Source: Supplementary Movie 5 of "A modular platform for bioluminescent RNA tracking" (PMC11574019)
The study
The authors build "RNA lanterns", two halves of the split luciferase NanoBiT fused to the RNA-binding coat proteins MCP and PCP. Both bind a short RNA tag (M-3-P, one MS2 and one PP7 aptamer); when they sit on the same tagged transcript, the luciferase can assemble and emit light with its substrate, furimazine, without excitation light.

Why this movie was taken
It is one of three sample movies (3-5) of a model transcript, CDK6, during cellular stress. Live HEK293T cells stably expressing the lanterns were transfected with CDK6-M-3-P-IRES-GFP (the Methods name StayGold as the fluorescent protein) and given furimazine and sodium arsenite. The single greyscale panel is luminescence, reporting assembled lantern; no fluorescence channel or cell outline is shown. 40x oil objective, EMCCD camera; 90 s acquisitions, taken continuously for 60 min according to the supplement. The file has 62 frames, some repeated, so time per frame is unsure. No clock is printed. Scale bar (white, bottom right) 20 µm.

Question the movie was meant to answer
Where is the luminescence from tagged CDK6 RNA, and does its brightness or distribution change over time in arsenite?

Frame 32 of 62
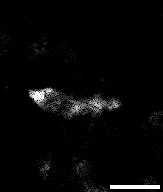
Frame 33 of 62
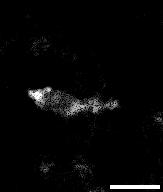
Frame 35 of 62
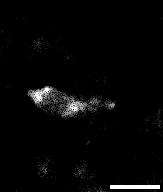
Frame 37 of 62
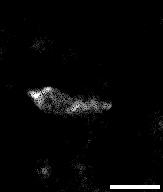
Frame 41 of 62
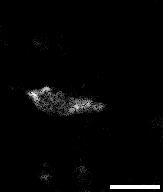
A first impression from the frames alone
The compact RNA-rich focus may not have dispersed: it seems to reappear and move a few micrometres out along the process. Frames: a focus about 2-3 µm wide sits at the corner, at the base of the process, through frame 50, when the rest of the cell is almost even. It smears in 51-52. A compact spot reappears in 53, is again clear in 56-60 a few micrometres farther out, and is still the brightest part of the stub in 62. The notes used the smearing to argue for thick cytoplasm, but one body moving during a long exposure would also smear. Inference: this could be an RNP-rich or organelle-associated body pushed into the process, or a retraction bulb filling as the process shortens. The bulb is likelier, but the evidence against a lasting condensate is weaker than the notes state.

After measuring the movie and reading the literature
RNA light likely fills a shrinking cell stub
In one arsenite-treated cell, a bright spot of RNA-linked light smears along a thin process for two frames and gathers again, which probably reflects the process stretching and then shortening, although a single moving RNA-rich body cannot be ruled out.

This is one event in one cell, and the tests that would settle its cause (a volume marker, G3BP1, shorter exposure) do not exist for that cell.

In arsenite the cell rounds up and drifts. Its left corner, at the base of a thin process, holds the brightest lantern light in frames 30-50. In 51-52 that focus smears along the process; from 53 it gathers again. The dip is real: light within 2 µm falls from about 0.09-0.10 of the cell to 0.06 in two successive frames and recovers, about four times the patch noise. Clipping and repeated frames do not explain it.

The outward move is much smaller than it looks. The peak had already drifted 4 µm by frame 50 and shifts about 0.8 µm across the smear. Its distance from the cell's centre stays near 11 µm, once 12.5, and the neck of the process advances with it.

The likeliest reading, about 70%, is cytoplasm in a process that lengthens and then shortens. Light per length is lowest in the smear and higher afterwards under nine ways of marking the process, and light between neck and tip barely changes into the smear. The process had been brightening before. But stub light then rises about 20%, so shortening alone is not the whole story, and peak brightness follows length significantly in only two of nine definitions.

A single RNA-rich body smeared by the exposure is not excluded; I give it about 15%. A kernel of the early focus accounts for the light in 51-52 without loss. It would need to reach up to 6.8 µm outward in both exposures and return near its start, which is awkward but possible. I first took the excess in the re-formed focus as evidence against it; that test fails its own control when the background is freed, so I withdraw it.

Elsewhere, smear-and-regather appears in 0 of 4 movies. In 1 of 4, the beta-actin movie, a process brightens per length as it shortens (frames 16-25), but its light also jumps once without shortening and falls at the end. Fig. S11B shows mCherry in that process too. No movie lacks arsenite.

In what I read, the source paper does not describe the event and says granule localization could not be confirmed. Arsenite-driven edge retraction with mRNA redistribution is already in print, as is RNA clustering in retracting protrusions. What is seen is a smear and a regathering; the cause is untested. Interest is low.

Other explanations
A. One lasting RNA-rich body, smeared while moving: about 15%. For: a kernel fit to the early excess gives near-unchanged total in 51 and 52 (0.96-1.03 over three floors), in line with 0.95-1.2 in control frames 46-50. So the smear itself does not exclude one body. The peak position is also continuous. Against: about half the kernel light must lie more than 2 µm outward, up to 6.8 µm, in both exposures, with the peak back within about 0.8 µm. From 53 the fixed-floor fit needs 1.1-2.2 times the early excess, but that can be a rising process background: when the background is freed, the fit no longer returns 1 for its own reference frames (1.5-3.2 in 48-50), so it cannot decide.

B. Organelle or perinuclear mass giving a real local concentration at the corner: about 11%. For: corner up to 3.9 times the median; similar cap in movie 2. Untestable here.

C. Noise alone: about 4%. For: 54 and 58 dip too. Against: two low frames in a row, with light spread to the tip in both.

A stress granule is a form of A; no marker was imaged in this cell.

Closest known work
PMC3088712 (opened at matching passages), nearest: live U2OS in 0.5 mM arsenite; after about 30 min cell edges in most cells retract toward the nucleus, beta-actin mRNA granules collect there, peripheral granules are not recruited. Same: arsenite, live mRNA, retracting edge. Different: single granules, other RNA and cell type. Left as new: only one cell with bulk CDK6-lantern light spreading and gathering in a process.

PMC6639073 (opened at matching passages): APC-dependent RNAs are silenced and coalesce into clusters in retracting protrusions. Same: RNA gathers as a protrusion retracts. Different: no arsenite, endogenous localized RNAs, molecular clusters.

PMC5638855 (not opened, abstract): RNAs enriched in contractile protrusions. PMC10651888 (not opened, abstract): RNAs in HEK293T arsenite granules; CDK6 not checked.

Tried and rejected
Repeats or splices in this movie: none after frame 2. Top saturation in 47-62: absent in the cell. Jump in the kymograph: none. Spot flux against tip position: no correlation (rho 0.14, p=0.63). Segment peak against length: rho -0.39, p=0.18; rho -0.40, p=0.12; 2 of 9 definitions significant. Constant stub light: holds into the smear, fails after it (+20%). Kernel fit as a test against one body: withdrawn, because it fails its own control once the background is freed. Movie 1: light per length rises 0.0166 to 0.0235 as the process shortens from 20.4 to 15.6 µm (f16-25) at roughly steady process light (0.33-0.39 of a cell-body window), but light nearly doubles from f15 to f16 (0.18 to 0.34) with little shortening, and in f25-29 light and density fall (0.37 to 0.29; 0.0235 to 0.0198), both against simple conservation; a neighbour's out-of-focus glow contaminates the reference. Earlier movie 1 tip ratio: too noisy.

